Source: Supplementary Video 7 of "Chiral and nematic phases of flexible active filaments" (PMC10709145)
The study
The authors combine simulations with purified proteins to ask how properties of single filaments of FtsZ, a bacterial tubulin homologue, relate to their large-scale organization. FtsZ is recruited to a supported lipid bilayer by its membrane anchor FtsA, with ATP and GTP. No cells are filmed.

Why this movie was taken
It images the point mutant FtsZ L169R (leucine 169 to arginine), chosen as a candidate for altered filament shape or stiffness; wild-type FtsZ is in a separate movie. The method is high-speed atomic force microscopy on a bilayer on mica. It is label-free; the orange-gold scale presumably shows height, brighter being higher (not stated). Five panels run left to right: "Increasing density", "Low density", "High density", and two under one shared heading about tightly packed filaments and a nematic defect (a fault in local alignment). Each panel has its own clock in seconds, starting at 0.0, and the clocks end at different times (first panel 670.5 s). Acquisition was 3 and 2 frames per second; which panel had which is not stated. Scale bars 500 nm; magnification differs between panels. Text below the panels is part of the slide.

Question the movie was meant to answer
What are the shape, movement and arrangement of L169R filaments at different surface densities?

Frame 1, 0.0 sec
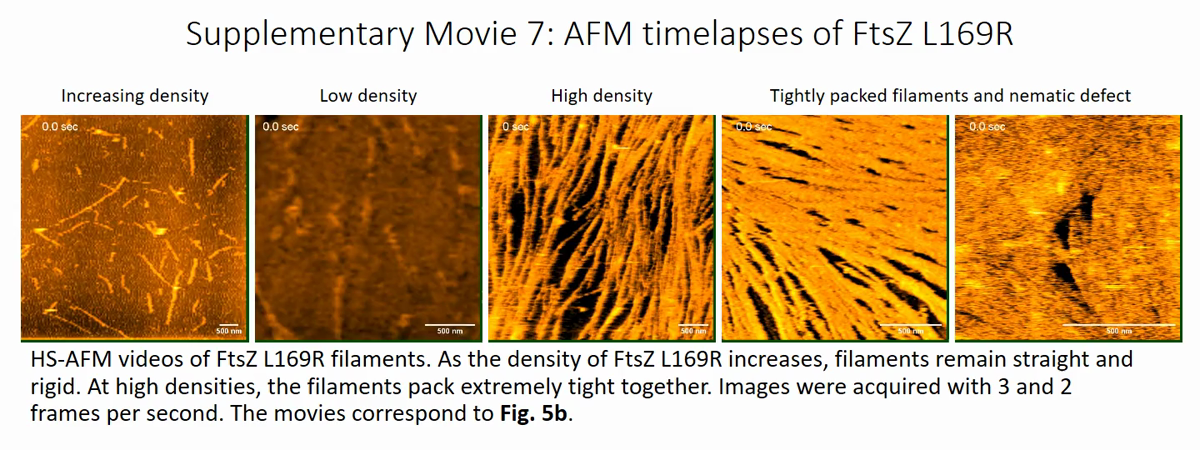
This is a stripped-down bacterial division system: FtsZ, a tubulin homologue, polymerizes with GTP into filaments, and ATP-bound FtsA tethers them to the bilayer. In other work, GTP hydrolysis drives treadmilling, with subunits added at one end and lost at the other, so filaments advance while each subunit stays put. Wild-type filaments on membranes are often curved and can organize into rotating rings. The L169R substitution, reported elsewhere to strengthen lateral association, tests how filament shape and stiffness set collective order as the membrane fills.

The panels already sample that range. In the increasing-density panel, sparse filaments lie mostly straight and in mixed directions, some longer than a micrometre, so crowding does not yet align them. Low-density filaments are few and faint. At high density they run side by side in gently bending bundles that merge and split around bare membrane, with no rings. In the fourth panel packing is nearly continuous; the remaining gaps are slits parallel to the filaments, and their direction fans across the field, showing nematic order with splay. In the last, an almost closed layer leaves a few holes, probably near a defect core where alignments cannot be reconciled. One frame cannot show treadmilling or turnover.

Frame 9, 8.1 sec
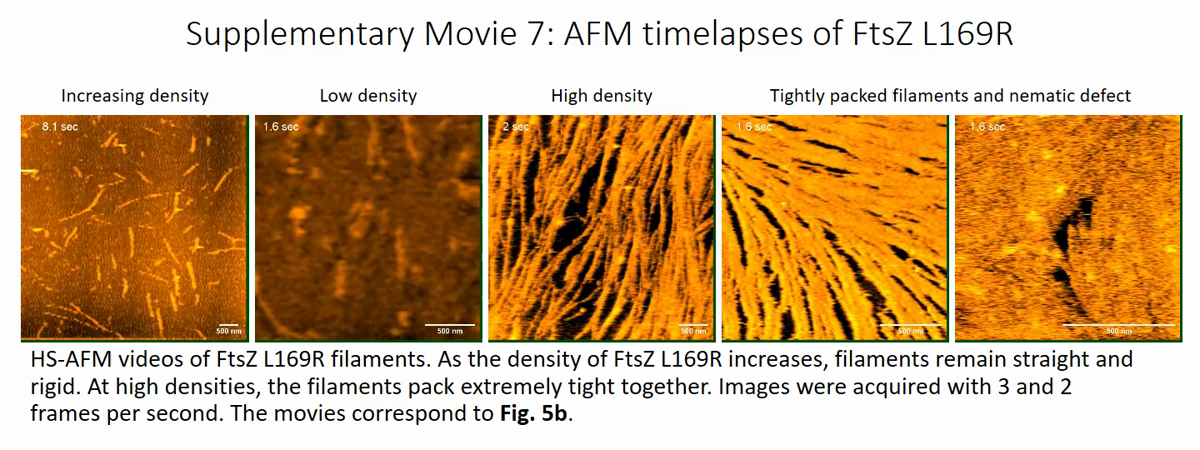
Single L169R filaments are mobile on the membrane while the packed layers mostly keep their order. In the increasing-density field, filaments shift and reorient within 8.1 s but stay straight and randomly directed, and coverage has not clearly risen. The longest filament no longer appears as the same continuous line. It could have fragmented, lost subunits or moved, and individual filaments cannot be followed well enough to separate sliding from turnover. The sparse low-density filaments also change position within 1.6 s.

At high density, bundles keep their course for 2 s while gap edges change, probably because neighbours restrict sideways movement. In the splayed layer, the fan appears displaced sideways by about 0.6 µm at 0.8 s, probably a shift of the scanned area rather than filament movement. By 1.6 s, neighbouring gaps join into a longer slit along the filaments, suggesting local separation without lost alignment. The holes beside the presumed defect persist: two join and the lower one narrows.

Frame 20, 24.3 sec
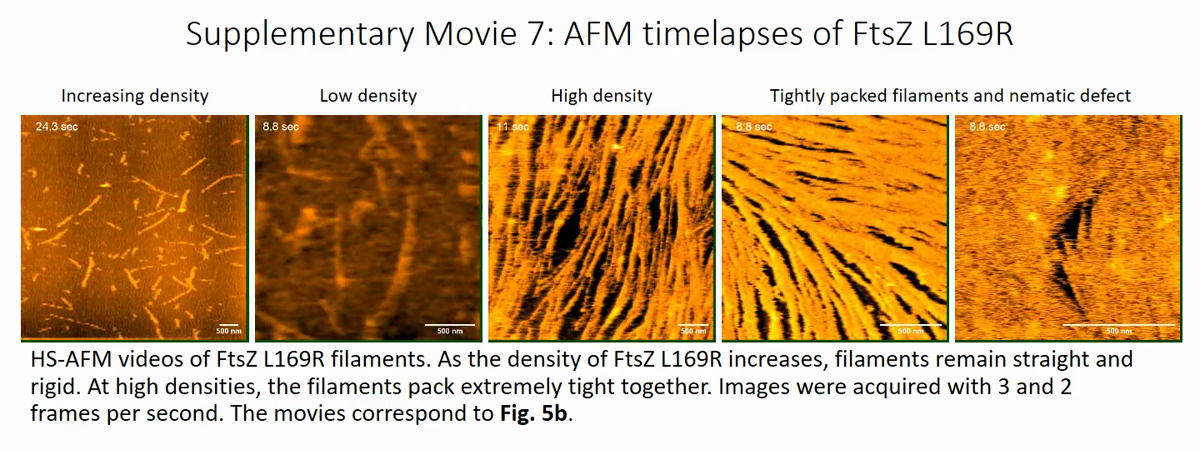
Packed L169R filaments hold their common direction while the openings between them are remodelled. At high density, a thin strand crossing the largest gap is gone by 4 s, leaving a wide bare patch. From 7 s fine filaments again project into or cross it, and by 11 s it is narrower. A bright particle beside it stays fixed, so scan drift does not explain this. Filaments probably enter by sliding, growth or landing from solution, guided by their neighbours; shrinkage or detachment could open space.

At low density, short faint segments give way to longer filaments; one lengthens from about 0.7 to over 1 µm between 4.0 and 8.8 s. Growth, end-joining or firmer membrane binding could each contribute. It bows gently, so L169R filaments are stiff rather than perfectly straight.

The splayed layer keeps its fan. The holes beside the presumed defect merge and separate again, showing local mobility without closure. In the increasing-density field, filaments still point in mixed directions, with no clear gain in coverage.

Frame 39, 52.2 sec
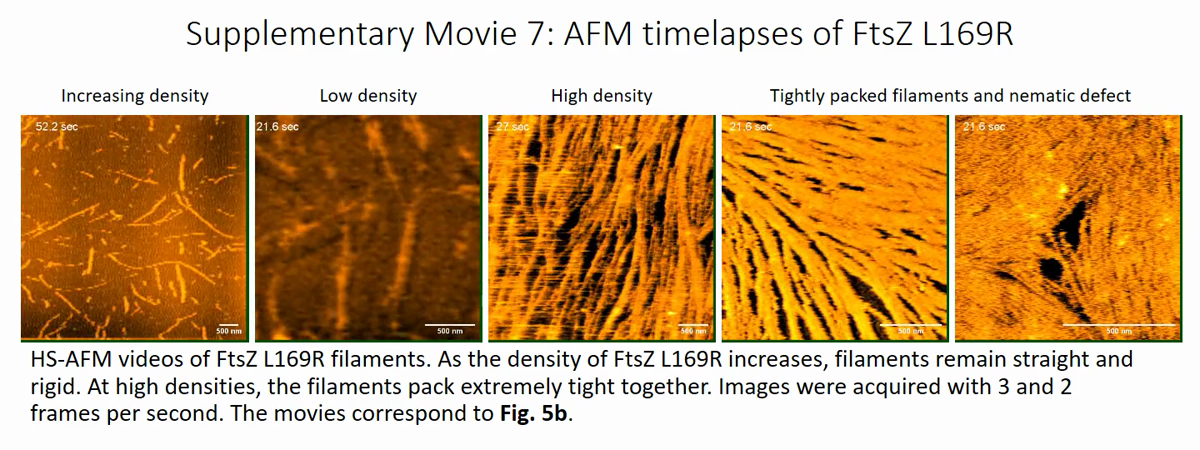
Packed L169R filaments keep their alignment while bare membrane is repeatedly filled and reopened. At high density, filaments occupy much of the large gap by 14 s, leave it partly open again by 16-19 s, fill it at 20 s and reopen it by 24 s; another space opens among the looser bundles below it by 16 s. The tighter bundles beside this region keep their course, so crowding probably restricts rearrangement. Streaks across the looser bundles at 27 s are along the scan lines, not crossing filaments.

Around the presumed defect, filament directions become clearer from about 15 s: filaments approach the holes from several sides and do not share one axis. This strengthens the defect reading, perhaps a threefold one. The lower hole changes from a slit to a rounder opening as its tail fills. The splayed layer keeps its fan.

In the increasing-density field, several filaments now look longer, probably through growth or end-joining. Some meet at shallow angles, and two steep filaments about 1 µm long each have one end against a shallow one. Overall they remain unaligned. At low density, two nearly parallel filaments persist near their earlier positions, suggesting stable tethering, although subunit turnover is invisible here.

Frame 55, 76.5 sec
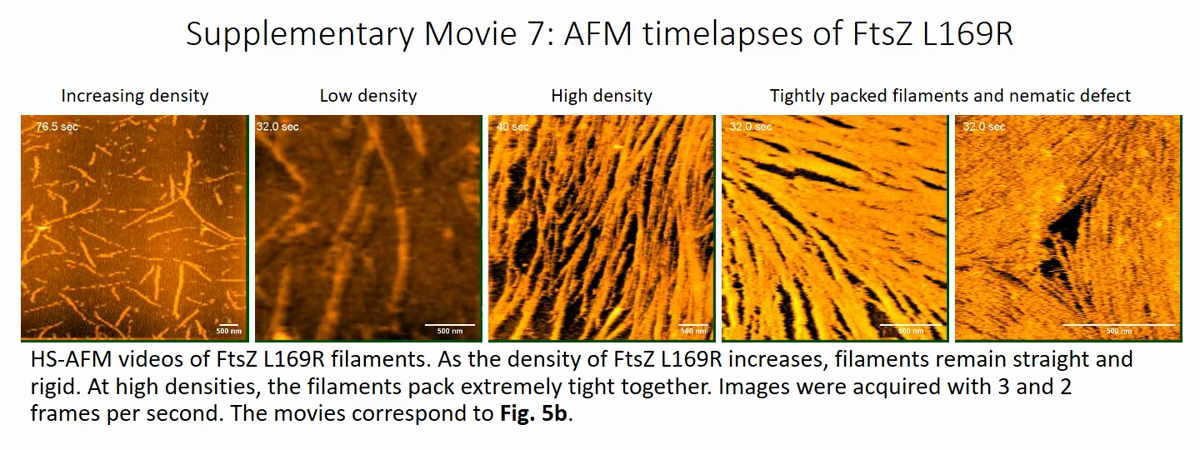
Packed L169R filaments redistribute open membrane without losing their alignment. At high density, filaments reduce the broad central gap to narrow slits by 28-29 s, while new bare patches open among the looser bundles beside it by 34 s and again at 40 s. The tight bundles on the other side keep their course. Filaments probably slide lengthwise or exchange with solution, since sideways movement is blocked by neighbours.

The splayed layer behaves similarly: slits widen in one sector of the fan while its directions hold. Around the presumed defect, the upper hole stays roughly triangular as filaments approach from different sides, supporting a threefold defect; thin strands now divide the lower opening.

At low density, two segments form one apparently continuous, gently bent filament from about 23 s, consistent with end-joining or growth. By 32 s its neighbour has tilted and the two converge, so tethering permits reorientation. In the increasing-density field, filaments are slightly longer and cover somewhat more membrane, but remain mostly straight and unaligned, so coverage is still too low to impose order. The two steep filaments persist where their ends meet shallow ones, which suggests that such contacts hold them in place.

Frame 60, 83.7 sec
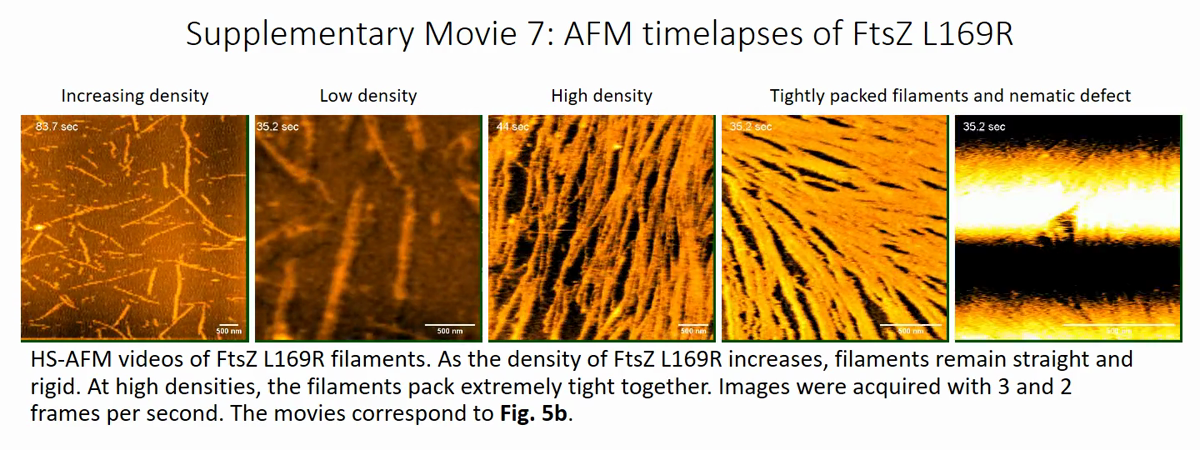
L169R filaments make and break end contacts. In the increasing-density field, a steep filament about 1.1 µm long reaches over 2 µm between about 78 and 84 s, when another steep segment meets its free end with a slight kink. End-joining explains this better than growth, because about 0.9 µm in 5-6 s is faster than the roughly 60 nm/s growth measured in a related system [PMC5979038]. Its other end stays against a shallow filament.

At low density, the convergence of two filaments proves reversible: by about 33.6 s one has a distinct free end, well short of the other, with a short strand lying beside its tip. Its upper part may have shortened, detached or slid away. The neighbour now bends sharply where its thin upper and thicker lower parts meet, so the earlier "continuous" filament may be two segments touching end to end rather than a joined polymer.

In the splayed layer, broad slits in one sector become narrower while the fan holds, and high-density bundles keep their course as bare patches between them change shape. This again fits movement or exchange along the shared axis.

The triangular hole at the presumed defect persists through 34.4 s. The bands at 35.2 s are probably a loss of height tracking, not filament disassembly; the hole's edge remains visible through them.

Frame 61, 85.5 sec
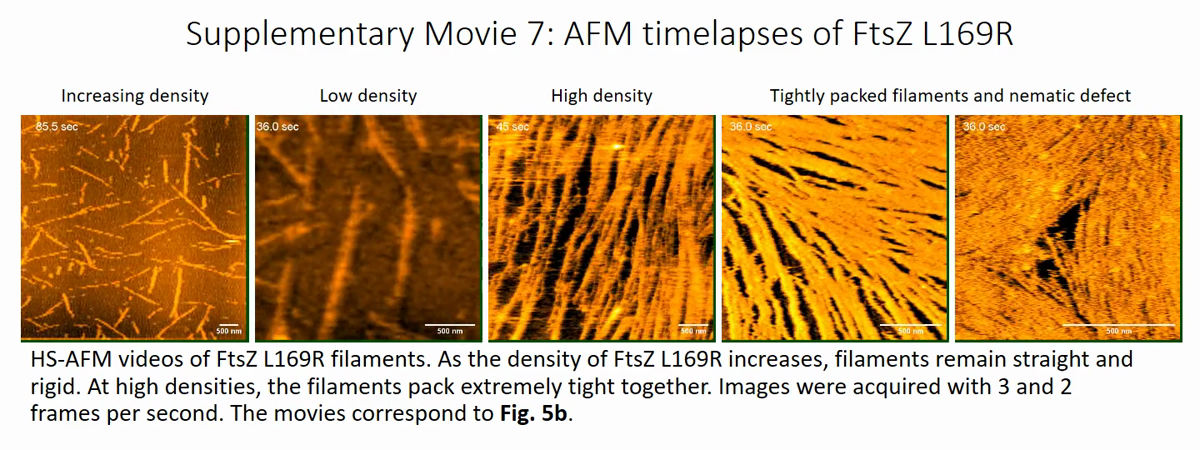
The packed L169R layer around the presumed defect is intact, so the bands at 35.2 s were a tracking fault and not disassembly: by 36.0 s the triangular hole is back, with strands still separating it from the opening below. Filament directions are now clear on three sides. On one flank they run almost parallel to the hole's long edge and bow slightly; the other two groups slant toward it along different axes, and a narrow slit extends from the lower opening between two of these groups. This strengthens the threefold reading, a −1/2 nematic defect. Stiff filaments probably cannot bend sharply enough to fill such a core, so bare membrane remains there, although loss of filaments at the core could also keep it open.

Elsewhere, order is unchanged. High-density gaps change outline within 1 s while bundles keep their course, the splayed layer keeps its fan, and the low-density kink persists, as expected if its two segments only touch. Sparse filaments remain unaligned.

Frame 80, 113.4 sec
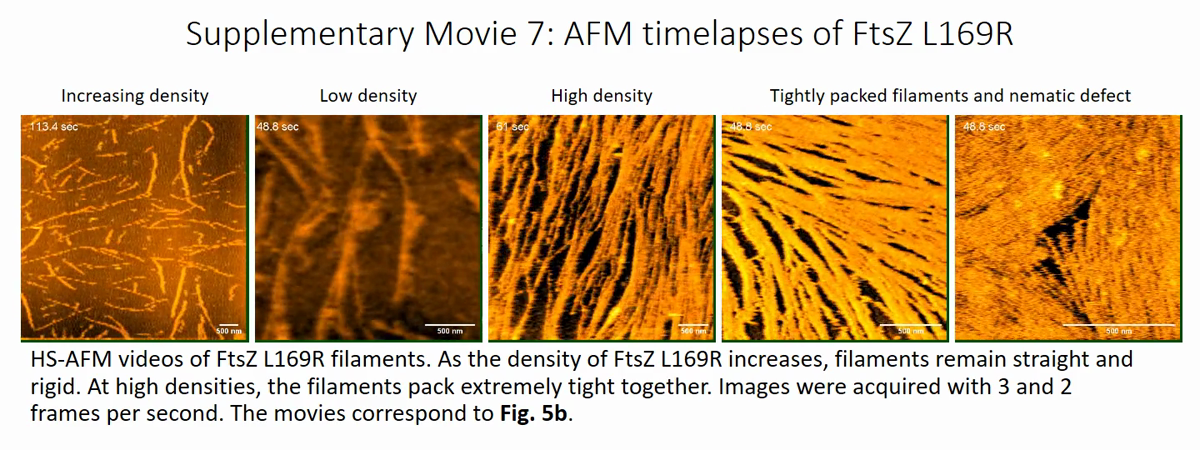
L169R filaments are becoming more numerous in the low-density field, where new contacts form. A gently curved filament is clear beside the existing pair by 44.8 s, and the kinked neighbour is now raised and widened just below its bend. By 48.8 s more segments surround the pair, and the other filament has a thick, raised patch where a short strand had lain beside its tip since before 40 s, with strands diverging below. Filaments probably land or grow here and then touch or overlap; lateral association, which L169R is reported to strengthen, could hold them, but the blurred contacts cannot separate overlap from bundling.

At high density, a broad gap among the looser bundles is open at 52-53 s and is partly refilled by 58-61 s, while the tight bundles keep their course. The splayed layer keeps its fan as its slits widen and narrow. Around the presumed defect, the hole persists but looks slimmer by 48.8 s, with filament ends projecting into its lower part.

In the increasing-density field, several long filaments now bow visibly, showing finite stiffness. Shallow directions begin to outnumber others, a weak bias that scanning could exaggerate, while the two steep filaments persist.

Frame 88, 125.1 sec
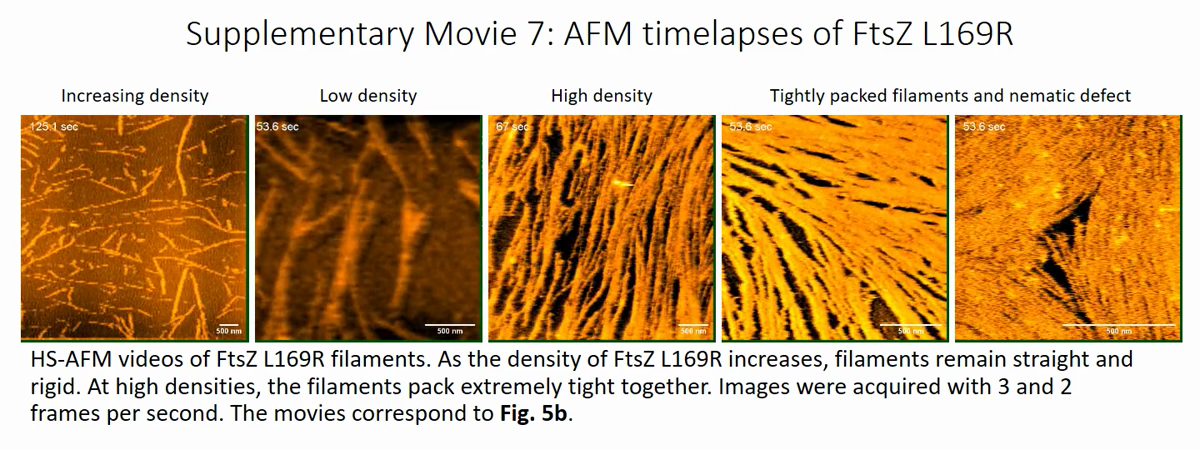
L169R filaments rearrange some contacts within seconds and keep others, while packed filaments keep their shared direction. At low density, the thick patch of 48.8 s becomes by 51 s a nearly straight filament with a short strand still beside its tip, so the two probably overlapped or looped together briefly without parting. The filament on one side now meets a shorter segment at a Y-shaped contact, and the kinked neighbour stays raised and widened below its bend, which supports touching or overlapping pieces.

At high density, fixed particles and bundles jump together by nearly 0.6 µm between 61 and 62 s, so that displacement is a scan shift. After it, a gap among the looser bundles enlarges by 64 s, is slightly reduced at 65 s and larger again at 66-67 s, while the tight bundles stay aligned. Local sliding or exchange probably drives this.

Around the defect, the lower opening is wide and clear again, so the slimming was reversible. The splayed layer keeps its fan. In the increasing-density field, shallow filaments are now more common than steep ones, but neighbours still point in varied directions.

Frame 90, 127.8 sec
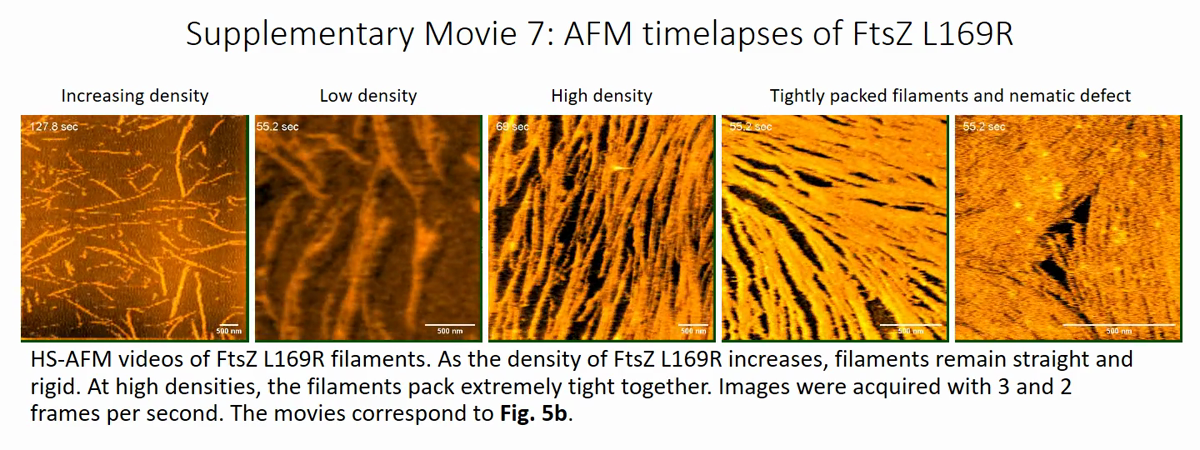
L169R filaments at low density keep two of their contacts through 55.2 s. The raised, widened patch on the kinked filament persists; lateral association could be holding it, but a particle or overlapping ends would look similar. Beside it, the short strand along the tip of the straight filament also remains. At 54.4 s a narrow gap separates the two, so this is a neighbour lying alongside rather than part of the same polymer. The filaments shift together by roughly 0.2 µm at 54.4 s, which suggests scan drift rather than sliding.

In the splayed layer, neighbouring gaps join into a long, curved slit by 55.2 s, so packed filaments again separate along their shared axis without losing order. At high density, the whole field jumps back by about 0.2 µm at 68 s, another scan shift; apart from that, a gap among the looser bundles is wide at 68 s and partly refilled at 69 s. Strands now cross the upper hole at the defect, but do not close it. In the increasing-density field, filaments are only weakly biased toward shallow directions.

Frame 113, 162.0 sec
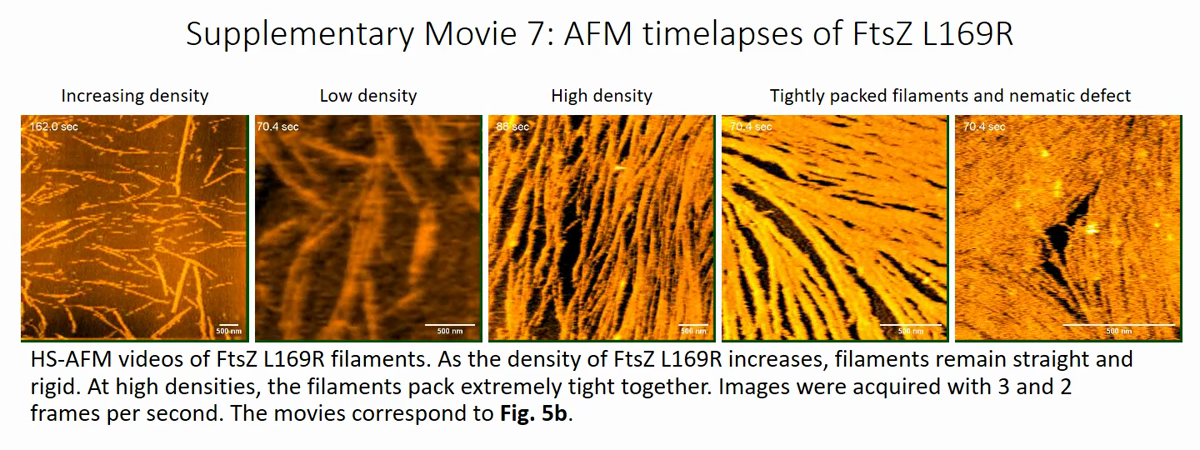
L169R filaments begin to show local order in the increasing-density field. By 162 s they are longer and cover about twice the membrane they did at first, and groups of neighbours run roughly parallel in shallow arcs. Stiff filaments probably start to exclude one another from crossing orientations as the membrane fills, although scanning may favour those lying along the scan lines. Steep filaments persist at their earlier sites; at the lower one, several now diverge from near a common point on a shallow filament.

At low density, one filament is resolved from about 62 s as two or three parallel strands, some 60-150 nm apart, so filaments are gathering side by side. The raised patch on the kinked filament spreads along its length, favouring overlapping or side-by-side segments over a particle. Its thin lower end, about 0.4 µm long, tilts at 69.6 s and is separate at 70.4 s. That is too fast for treadmilling at tens of nanometres per second [PMC5979038], so a weakly held end has probably pivoted or broken away.

High-density filaments open a slit from about 75 s that spans about 2 µm by 80-83 s; strands divide its upper part at 84-86 s, and over 1 µm stays open at 88 s. At the defect, the upper hole pinches as its lower part joins the opening below.

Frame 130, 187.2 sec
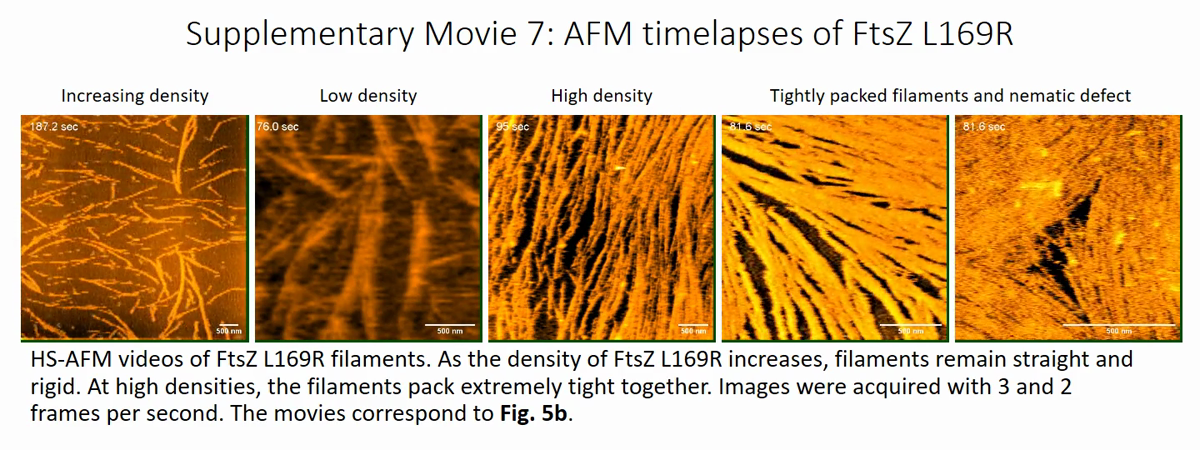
Packed L169R filaments can separate and come together faster than treadmilling alone would probably allow. In the splayed layer, a broad slit among the fanning bundles breaks into narrow gaps by about 78-79 s, then a slit almost 1 µm long opens there by 81.6 s. A neighbouring slit stays in place throughout, so scan drift does not explain this. Groups of filaments probably shift sideways together, or some detach and rebind, while their neighbours preserve the fan. At the presumed defect, strands again divide the lower opening and make its edges ragged without sealing it.

At low density, the thin end that had separated is back in line by about 74-76 s, so the loss was reversible, probably through realignment or rebinding of a segment. This recording and the high-density one then stop at 76.0 and 95 s; their stillness afterwards is not stability.

In the increasing-density field, long shallow filaments bow and crowd together while the steep ones thicken in place: the upper one is now resolved as two strands that part toward one end, and the lower group includes at least three that meet at a common point. New filaments therefore probably land or grow alongside existing ones.

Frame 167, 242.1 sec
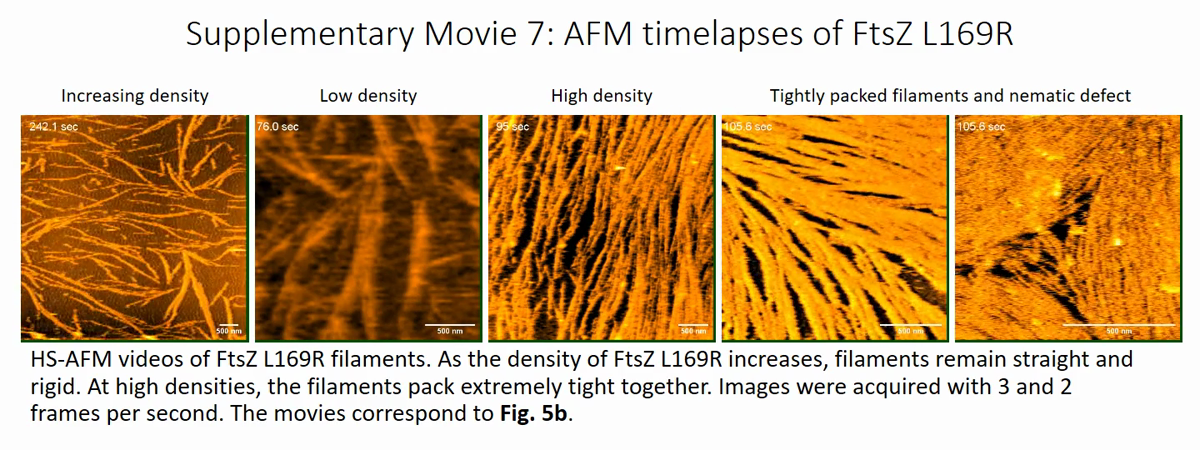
L169R filaments in the increasing-density field are longer, more numerous and more ordered. By 242.1 s many run together in broad, shallow arcs across much of the field, while the two steep groups persist and thicken at their sites, so alignment now covers larger domains without a single direction. Growth and landing probably add filaments, and crowding by stiff neighbours increasingly excludes crossings, although lateral attraction or a scan-direction bias could contribute.

Around the presumed defect, the membrane opening changes from a compact group of holes at 94.4 s to a three-armed gap by 105.6 s. A new slit appears on one flank at 96.0 s and widens, while strands divide the older lower opening. The arms separate differently oriented groups, further supporting a threefold, −1/2 defect. Filaments probably slide apart or detach along these weakly matched boundaries.

In the splayed layer, the long slit breaks into short gaps by 94.4 s as others widen nearby, and the fan holds.

